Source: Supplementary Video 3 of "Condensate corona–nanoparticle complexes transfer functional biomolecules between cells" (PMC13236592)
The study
The authors give synthetic nanoparticles to cultured human cells, follow the particles after uptake by live imaging, and analyse the biomolecules that coat them.

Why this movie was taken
It is one of three live-cell examples covering different particle surfaces and cell types. Here the cells are U87, and the particles are magnetic-cored, silica-shelled (mSiO2) and functionalized with ApoE. Green is FITC in the particles; red is CellMask Orange (CMO), a cell membrane stain. By the general methods, cells got particles (800 µg/ml) for 10 min, were washed, stained with CMO for 20 min, washed again and imaged at 37 °C on an Opera Phenix, about 3 s per frame. Single panel; scale bar 10 µm. A thin line is a drawn particle track coloured by time (violet early, red late), not a fluorescent signal. The printed clock reads 32 s in the first frame and 1 s in the last, so playback does not run straight from start to end; whether the clock shows real seconds is unsure.

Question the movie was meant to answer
How do internalized particles move over time, and where do they go relative to the cell?

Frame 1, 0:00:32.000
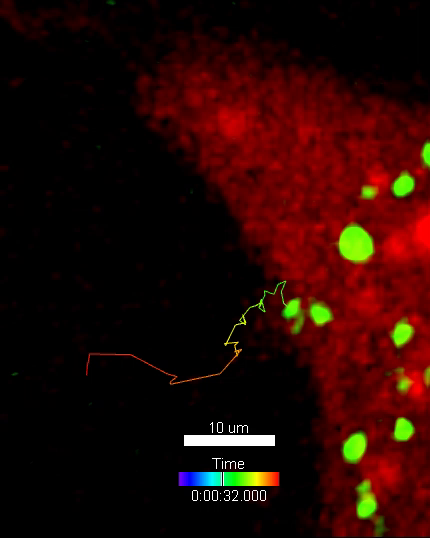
U87 cells, a human glioblastoma line, are handling silica-shelled particles that carry ApoE, a ligand for LDL-receptor-family proteins such as LDLR and LRP1. In other cells these receptors bring cargo in by clathrin-mediated endocytosis. Endosomes then travel on microtubules, inward with dynein and outward with kinesin, and their cargo is degraded, stored or returned to the surface. The experiment asks which of these routes the particles follow, and whether some leave the cell.

At this moment the cell is already loaded. FITC-bearing bodies are scattered across its CMO-stained area, many 2–4 µm wide, too large for single nanoparticles even allowing for blur, so they are probably clusters, perhaps packed in endosomes. CMO also has brighter patches, probably folded or internalized membrane. A single-plane view cannot separate particles inside the cell from those stuck to its surface.

The tracked cluster sits at the cell margin, beside a second cluster. Its drawn path, coloured for times after this one, winds along the margin in short steps, then crosses more than 15 µm of CMO-free space in longer ones. That path suggests release, but detachment from the surface or travel in a thin, poorly stained protrusion would look similar.

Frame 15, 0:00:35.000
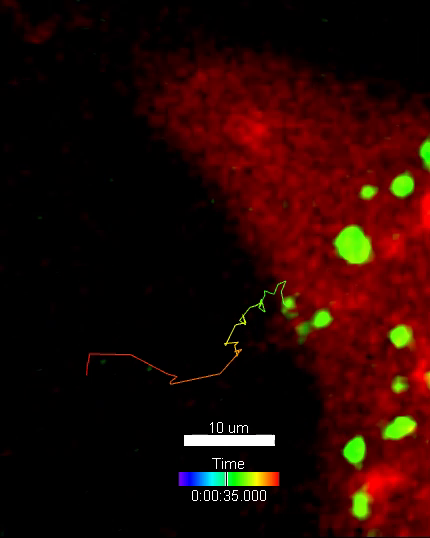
The tracked cluster is still held at the U87 cell's margin and has not left. A fainter FITC body beside it first bridges to the neighbouring cluster, so all three briefly form one chain. The tracked cluster then separates, moves about 2.5 µm along the edge and comes about 1 µm back, while the neighbour and the largest cluster deeper in the cell move less than 1 µm. Out-and-back motion like this would fit an endosome pulled by opposing kinesin and dynein, but a cluster loosely tethered to the outer membrane could jiggle the same way.

Its FITC signal also falls by nearly half, and the fainter body now lies apart, closer to the neighbour. The cluster may have split, or separate carriers may have touched and parted; tilting out of the focal plane could also explain the dimming.

Deeper in the cell, some clusters change outline and bright CMO patches fade or brighten elsewhere, so internal membranes are probably moving through the focal plane. Nothing here yet shows a release step.

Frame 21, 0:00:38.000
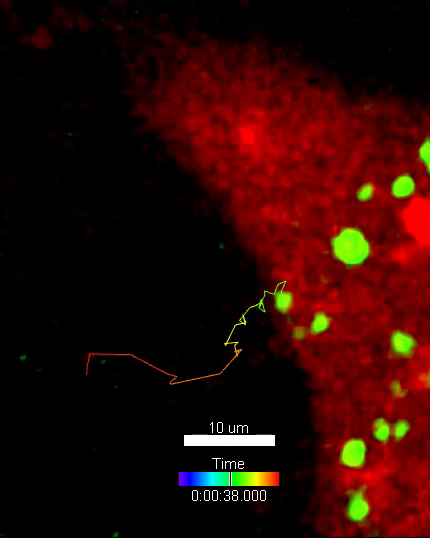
The U87 cell still holds the tracked cluster at its margin, and no release has begun. The cluster's FITC signal stays weak and blurred after a further shift of about 1.4 µm along the edge, then roughly doubles as a brighter, rounder body less than 1 µm from where it started. That recovery weakens the earlier idea that it split or lost particles. CMO over the whole cell brightens by about a third at the same time, so a change of focal plane is the simplest cause, although a loosely held cluster moving in depth would look similar.

Deeper in the cell, an elongated FITC body resolves into two smaller ones about 2 µm apart. This could be fission of one endosome or two touching carriers pulled apart by motors. A nearby cluster dims, perhaps leaving focus.

A rounded, FITC-free CMO body several micrometres across also comes into view deep in the cell, while another CMO patch farther along the cell fades. Membrane-rich compartments, perhaps large endosomes or folded surface membrane, are probably shifting without carrying detectable particles.

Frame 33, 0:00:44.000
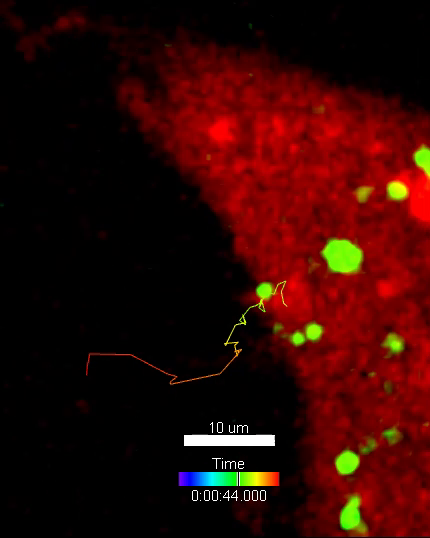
The U87 cell's tracked cluster now makes its first clear net move and comes within about 1 µm of the edge of the CMO-stained area, though it has not separated from it. It stretches, runs about 2 µm along the margin away from its neighbour, then turns outward. In the last step all clusters jump together by roughly 0.5–1 µm as CMO brightens across the cell, probably a jolt of the sample or focus; even allowing for this, the tracked cluster has moved about 2 µm independently. A directed run after back-and-forth motion fits kinesin gaining over dynein, but actin-driven movement or sliding on the outer surface would also fit.

Its FITC blurs and falls to about 60%, then returns bright and round near the edge, supporting a loss of focus rather than particle loss. A diffuse CMO patch appears where it had been. This may be membrane left nearby, but gives no evidence of fusion with the surface.

Deeper in the cell, the recently separated pair dims together, probably leaving focus. One cluster beside the large CMO body gains CMO overlap; a single plane cannot tell enclosure by membrane from superposition.

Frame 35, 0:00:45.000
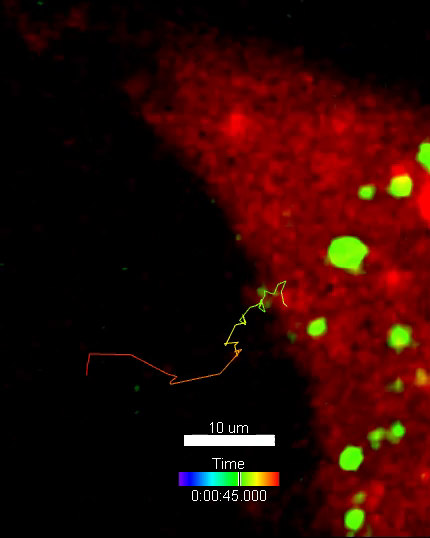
The U87 cell's outward-moving cluster pauses about 1 µm inside the margin and probably slips out of focus again; it has not been released. Its bright, round FITC signal drops to two faint spots about 1.3 µm apart, both near the edge of the CMO-stained area. Two earlier fades were followed by recovery, so loss of focus remains more likely than particle loss. The two spots could be parts of a tilted or loosely packed cluster, or separate carriers, so they do not establish fission.

The smaller of the two neighbouring clusters also nearly disappears, while the pair that dimmed deeper in the cell returns and a faint body near the large CMO compartment brightens. At the same moment all the clusters jump back by roughly 0.4 µm, undoing much of the previous shared shift, and CMO dims by about a fifth across the cell. That reversal points to a jolt of the sample or focus rather than steady drift. Bodies lying at different heights can brighten and dim in opposite directions when the focal plane moves, so these changes do not show individual carriers moving in depth.

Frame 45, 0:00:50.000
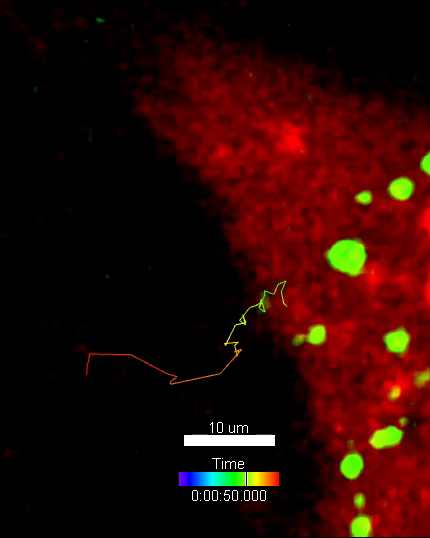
The U87 cell keeps the tracked cluster at its margin without further outward movement. Its FITC stays faint throughout, briefly forming a streak before ending as one dim patch. This longer dim phase still fits a carrier lying mostly out of focus, although partial particle loss cannot be excluded. The neighbour's small companion returns beside it, so its earlier disappearance was probably also a loss of focus.

Deeper in the cell, the pair that had separated brightens, draws together and ends as one elongated FITC body. That weakens the case for endosome fission: two carriers may be touching and parting, perhaps as motors pull them, though fusion or simple overlap would look the same.

A CMO-rich body moves about 2 µm to the edge of the largest cluster, possibly a membrane compartment meeting a particle carrier, but no transfer of particles is visible. The cluster that had gained CMO overlap has now lost it, so superposition or brief contact is likelier than stable enclosure.

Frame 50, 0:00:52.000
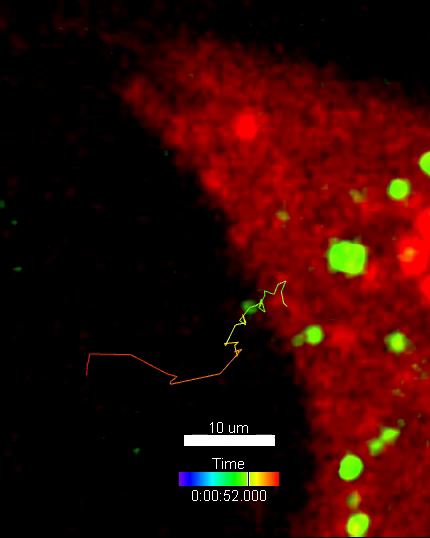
The U87 cell's tracked cluster moves outward again, about 1.5–2 µm, and now sits at or just beyond the edge of the CMO-stained area. It first stays dim and nearly still, then advances as its FITC partly recovers; CMO brightens across the cell at the same time, so the recovery is probably refocusing. Pause-and-run transport or sliding along the surface both fit; with no visible gap from the cell, release is still unproven.

Deeper in the cell, a CMO-rich body several micrometres wide appears beside the largest cluster. In the next image a similar body lies 3–4 µm away, and a small FITC spot lies within its outline both times, having shifted a little less, under 3 µm. If this is one body, it is better evidence than the earlier brief overlap that such a compartment, perhaps a large endosome, can carry particles, though stacking in depth or two different bodies remain possible.

The elongated FITC body again resolves into two touching lobes, favouring carriers that touch and part over completed fusion. Near the cell's tip, a diffuse CMO patch gives way to a compact, FITC-free body.

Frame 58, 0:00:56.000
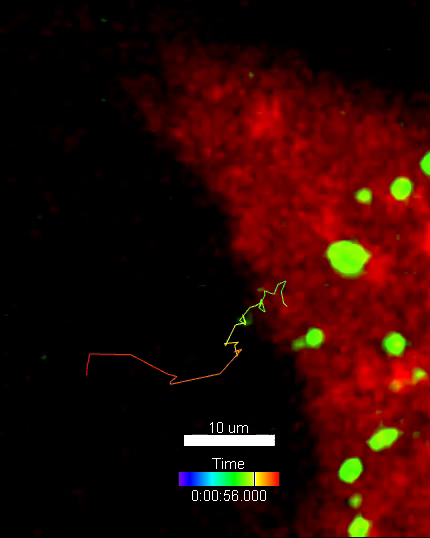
The U87 cell's tracked cluster has gained about another 1.5 µm, and its centre now lies just under 2 µm beyond the well-stained CMO edge. Weak CMO still reaches it, so there is no clean gap yet: it may lie on or in the thin outermost part of the cell. Deeper clusters shift under 0.5 µm, so this is not drift. After the initial outward step, it shuttles about 1 µm back and forth while its FITC brightens, stretches along the margin and fades again. Lingering here suggests a tether, such as a thin, poorly stained protrusion or adhesion to the outer surface. Hindered diffusion after detachment would look similar, so exocytosis is not shown.

The CMO-rich body carrying a small FITC spot disappears, returns with its spot, then largely leaves view again. Their joint reappearance strengthens the idea of one carrier, probably a large endosome. Beside the largest pair of neighbours, a faint FITC body becomes compact and bright, probably by coming into focus. The separating pair joins once more, again favouring reversible contact over fission or lasting fusion.

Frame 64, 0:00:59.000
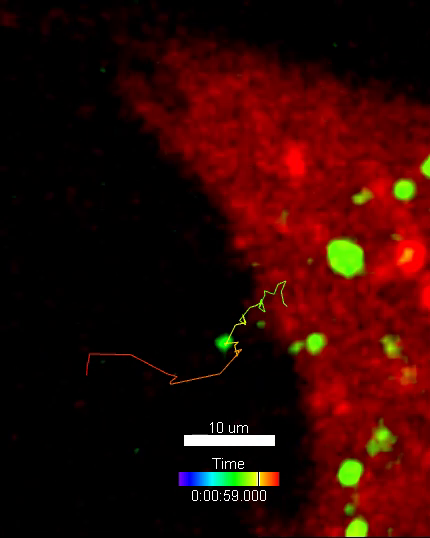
The tracked cluster moves decisively away from the U87 cell, about 3 µm outward, leaving the first clear gap: about 4 µm from its centre to the well-stained CMO edge, and about 2 µm to the weakest visible CMO. It first lingers as a faint streak, almost disappears, then returns compact and bright as CMO brightens by about half across the cell, so the particles left focus rather than dispersed. No CMO is detectable around the cluster, but a weak fringe covers part of the gap, so a thin, poorly stained protrusion remains possible alongside detachment. Exocytosis and shedding from the outer surface also still look alike. FITC is brighter at neutral than acidic pH, but refocusing explains this recovery more simply. A small FITC spot appears between cluster and cell, at the fringe, perhaps a fragment or a separate particle.

Deeper in the cell, a CMO-rich body re-enters view and shifts inward with a FITC spot, now ringed by CMO. If it is the earlier carrier, this supports enclosure in a large endosome. The joining-and-parting pair becomes ragged, and a nearby cluster dims, probably through tilt or defocus.

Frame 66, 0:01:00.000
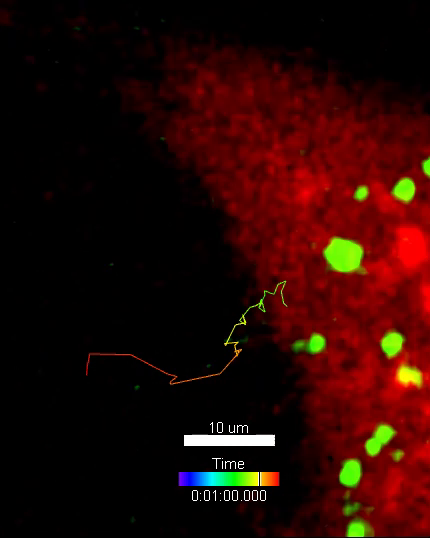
The U87 cell makes no clear new transport step, and the tracked cluster outside its margin nearly disappears. Only a faint FITC smear remains, about 1.5–2 µm back toward the cell, where weak CMO nearly reaches it; the small spot between them is gone. CMO over the cell falls by about a third at the same time, so loss of focus is the simplest reason for the fading. The small return fits free diffusion, a flexible tether or defocus, and detachment remains unproven.

Deeper in the cell, several clusters become compact and bright together, and the ragged pair resolves into two touching round bodies, so its raggedness was probably defocus or tilt. A focal shift that favours these deeper clusters and leaves the marginal one behind would explain both changes.

The large CMO body remains, but its FITC spot is lost, so the ring seen before may have been superposition; cargo off its midplane is also possible. A lower cluster brightens while overlapping CMO, perhaps a second particle-bearing membrane compartment.

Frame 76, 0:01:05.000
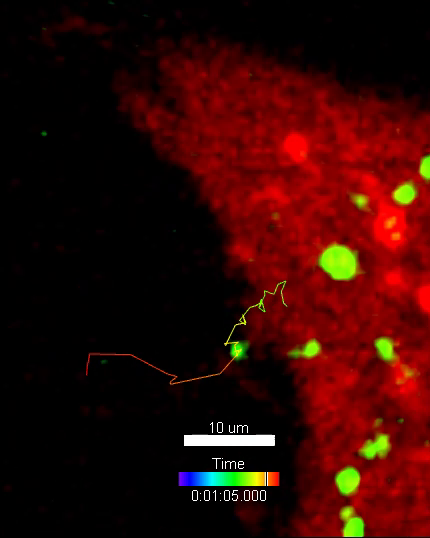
The U87 cell's tracked cluster makes no lasting outward step. Its FITC returns, almost vanishes, then brightens again within about 1.5 µm of the same place, so the particles have not dispersed. Meanwhile CMO becomes visible farther out: by the end weak CMO reaches the cluster, and the well-stained edge lies only about 1 µm from its centre. The gap seen at 0:59 has therefore closed, because the thin margin has either spread outward or come into focus. A tether, a thin protrusion or adhesion to the cell's outer surface is now as good an explanation as detachment.

Deeper in the cell, the large CMO body regains FITC, loses most of it, then shows two spots inside its outline. Late on, it travels about 4 µm toward the tip with the spots, while the largest cluster beside it shifts under 1 µm the other way. This joint, independent movement favours particles inside a large endosome, probably motor-driven, over superposition. A FITC-free CMO body also moves several micrometres back and forth.

The lower cluster and its CMO patch come apart, weakening my suggestion of a second particle-bearing compartment.

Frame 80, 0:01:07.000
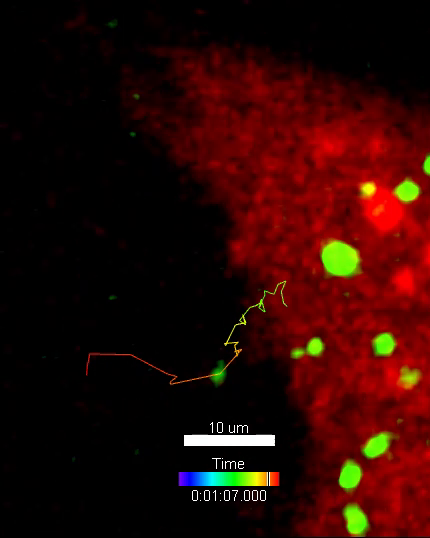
The tracked cluster moves away from the U87 cell again, by about 3 µm, now roughly 4 µm from the nearest visible CMO. Its FITC disappears midway and returns faint and elongated, so the match relies on the drawn path, and the route between is unseen. Inside the cell, the largest cluster shifts under 0.5 µm, so this is not drift. A free, micrometre-sized cluster could diffuse this far in a few seconds, and longer steps would fit loss of a tether. A flexible tether or poorly stained protrusion is less favoured but not excluded.

Deeper in the cell, the large CMO body moves about 2 µm further toward the tip and meets a small FITC cluster, which gains CMO overlap. This could be an endosome docking with a particle carrier, but no fusion or transfer is visible. Its own FITC spots dim to a faint remnant, probably through defocus. The FITC-free body near the tip loses its compact form, likely leaving the focal plane.

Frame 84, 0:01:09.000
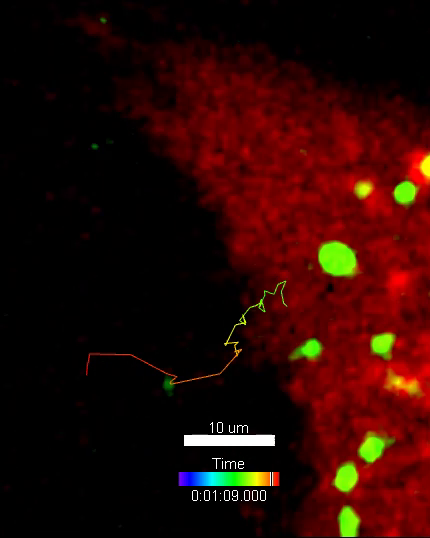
The tracked cluster moves farther from the U87 cell, jumping about 5 µm in a single step and then nearly stopping roughly 9 µm from the nearest visible CMO. Clusters inside the cell shift by under 1 µm. Its FITC stays faint but recognizable, so this match is firmer than the last. One long step followed by a near stop fits a detached cluster carried by diffusion, perhaps helped by fluid movement, better than steady motor transport. This favours detachment, but a long, unstained protrusion is not excluded, and the route of release remains unknown.

Deeper in the cell, the CMO-rich body probably travels about 5–6 µm away from the small cluster it had met, overlaps a second cluster, then reaches a third. The second loses its CMO overlap once the body has passed, as brief contact or superposition would predict. The small cluster behaves differently: it stays in place and keeps its CMO overlap, about twice the cell average, with a CMO patch left beside it. The meeting may therefore have left membrane on or around this carrier, through docking, partial fusion or splitting of the body, although separate membrane lying above or below it would look the same. A lower cluster becomes ragged and again overlaps CMO, but their earlier separation argues against assuming shared containment.

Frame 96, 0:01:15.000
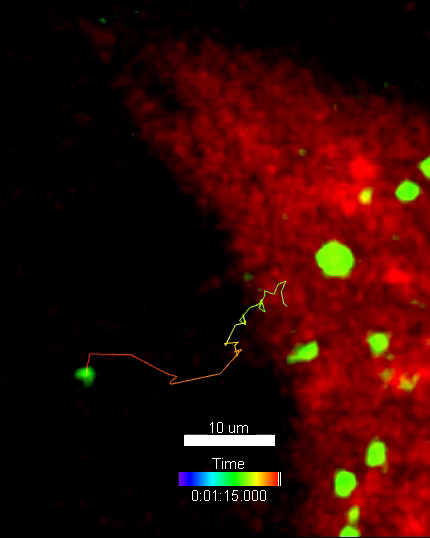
The tracked cluster is now about 17–18 µm from the U87 cell's nearest visible CMO. It first lingers and nearly vanishes, then takes two long steps of 4–5 µm each in similar directions before slowing to steps of 0.8–1.5 µm. Clusters inside the cell move far less, and no CMO follows it out. If images are about 3 s apart, a 2 µm sphere in medium would be expected to diffuse only about 2 µm per step, so fluid movement probably helps; the slowing could mean a dense cluster settling. Its FITC ends brighter, so it remains together. Detachment is now the best reading, but whether it was exocytosed or shed from the surface remains unresolved.

Back at the margin where the track began, a thin, weakly stained CMO process now projects about 3–4 µm, and small FITC bodies appear at the edge beside its base. So this cell can carry faint thin processes near particles, the kind of structure that could have tethered the cluster earlier.

Most clusters stay with the cell. The small cluster deeper inside keeps its CMO overlap throughout, and a CMO-rich body moves about 3 µm to meet it again, which argues for a lasting membrane association. The third cluster loses, regains and loses its overlap, as brief contact or superposition would.

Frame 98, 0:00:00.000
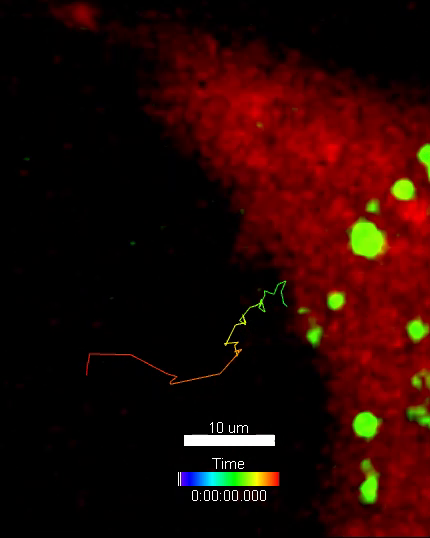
The U87 cell is now seen at the start of the recording, before the first note, so the distant cluster has not returned to it. The cell is already loaded with FITC clusters, as expected if binding or uptake happened before imaging. Only faint specks lie in the CMO-free space where the cluster later travels. Just inside the nearest margin lie a rounded FITC body and an irregular one, with a small faint spot at the very edge. Allowing for later movement of the clusters, the rounded body is most likely the future neighbour, and the small spot lies closest to where the track begins near 32 s. With the interval between unseen, no link is certain. This favours a source at the cell over a cluster drifting in from elsewhere, though one could have been out of focus, and surface shedding versus exocytosis stays open.

Compared with 1:15, the margin beside the track lies about 4 µm farther in, and so does the largest cluster, but a cluster near the cell's opposite edge is within about 0.5 µm of its later position. A shift of the whole sample cannot do that, so the cell probably spreads outward here, taking its lower clusters along. The spreading runs roughly in the track's outward direction, so widening distance from CMO is better evidence of departure than path length. A CMO-rich patch 2–3 µm across lies beyond the largest cluster; the bigger bodies seen later may have formed or entered focus afterwards.

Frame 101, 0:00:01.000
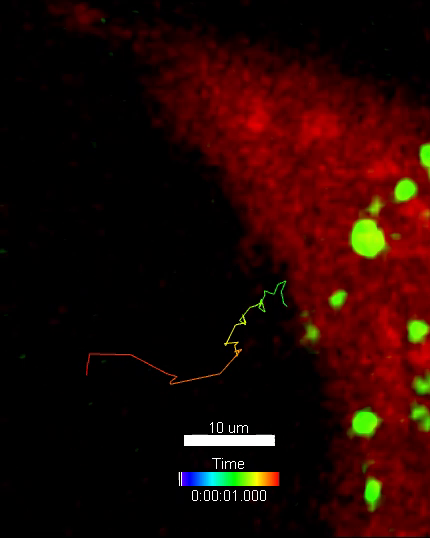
The U87 cell holds its particle clusters almost in place in this single early step, well before the tracked departure. The largest cluster and most others shift less than 0.5 µm, as expected for bulky cargo confined in crowded cytoplasm or bound to the surface.

The FITC bodies nearest the margin all lose signal: the rounded one shrinks, the irregular one falls to little more than half, and the small spot at the very edge almost disappears, but none crosses the edge. Dimming or shape change also appears in the small body beside the largest cluster, while faint spots emerge on the largest cluster's inner side. Clusters deeper in the cell hold or gain signal, and CMO dims slightly over the cell, so a small focal shift explains this mixture more simply than particle loss, fission or fusion.

CMO patches and the thin margin also change, with no release visible. Outside, the faint specks match none of those seen before, so they could be fast-diffusing small particles or detector noise. This baseline shows retention, but cannot identify the future tracked cluster or distinguish exocytosis from surface shedding.

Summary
U87 cells take up ApoE particles through the LDL receptor (PMC5609152), and in liver cells ApoE can be held in recycling endosomes and secreted again (PMC3251589). This movie shows later handling only, because the cell is already loaded with FITC clusters at 0–1 s. Most clusters stay with the cell. The margin beside the track spreads outward by about 4 µm between 0 and 1:15, carrying the largest and lower clusters with it, while a cluster near the opposite edge hardly moves. From 32 to 44 s, one cluster moves back and forth along the margin and comes within about 1 µm of its edge. It then pauses, and lies just beyond the well-stained CMO by 52–56 s, where weak CMO still reaches it. A gap of 2–4 µm opens at 59 s but has closed by 1:05, when weak CMO again reaches the cluster. From 1:07 it leaves in steps of about 3–5 µm, ending 17–18 µm from visible CMO at 1:15. Short, confined movement followed by long steps suggests loss of a tether, then diffusion probably helped by fluid movement. Much of its fading is probably focal: its FITC rises and falls with CMO brightness over the whole cell, while several deeper clusters change the opposite way. Deeper in the cell, CMO-rich bodies move several micrometres.

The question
The movie answers this partly. Most cell-associated clusters stay in or on the cell, while one moves outward and probably detaches. The frames at 32 and 45 s show it at the margin; those at 1:07, 1:09 and 1:15 show it clearly outside, with no CMO bridging the gap. The frames at 0–1 s show no distant cluster, favouring a source at the cell. Exocytosis is not shown: a single plane cannot prove the cluster was ever internalized, and surface shedding or an unstained protrusion would look similar. In the study's two A549 examples, many FITC clusters already lie outside cells, so particles left outside are common in these experiments. Identity sometimes rests on the drawn track, and one departure gives no release rate. The clock advances one unit per new image, so it probably counts images; at about 3 s each, the track would last roughly 2 min.

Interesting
1. A large CMO-rich body carries FITC spots for several micrometres (0:52–1:07), past a nearly still large cluster. It could be a macropinosome or large endosome; confidence is moderate, since its spots come and go. Fast z-stacks with dextran and Rab5 or Rab7 markers, plus nocodazole, would test its identity and microtubule dependence.

2. When that body meets a small FITC cluster at 1:07, the cluster gains CMO overlap and keeps it until 1:15, after the body has moved on; another cluster it passes loses its overlap at once. Docking, partial fusion or splitting could leave membrane behind, but stacking in depth could mimic it, so confidence is low to moderate. Volume imaging with a membrane marker and two particle colours would distinguish contact from transfer.

3. The departing cluster lingers within weak CMO or a few micrometres outside it before its long steps, and a thin, faint CMO process with FITC bodies near its base is visible at the same margin at 1:13–1:15. A thin protrusion, matrix or surface adhesion may have tethered it; confidence is low to moderate. A bright membrane reporter, correlative electron microscopy and gentle flow could reveal a tether; a membrane-impermeant FITC quencher would test whether the cluster was enclosed before departure.

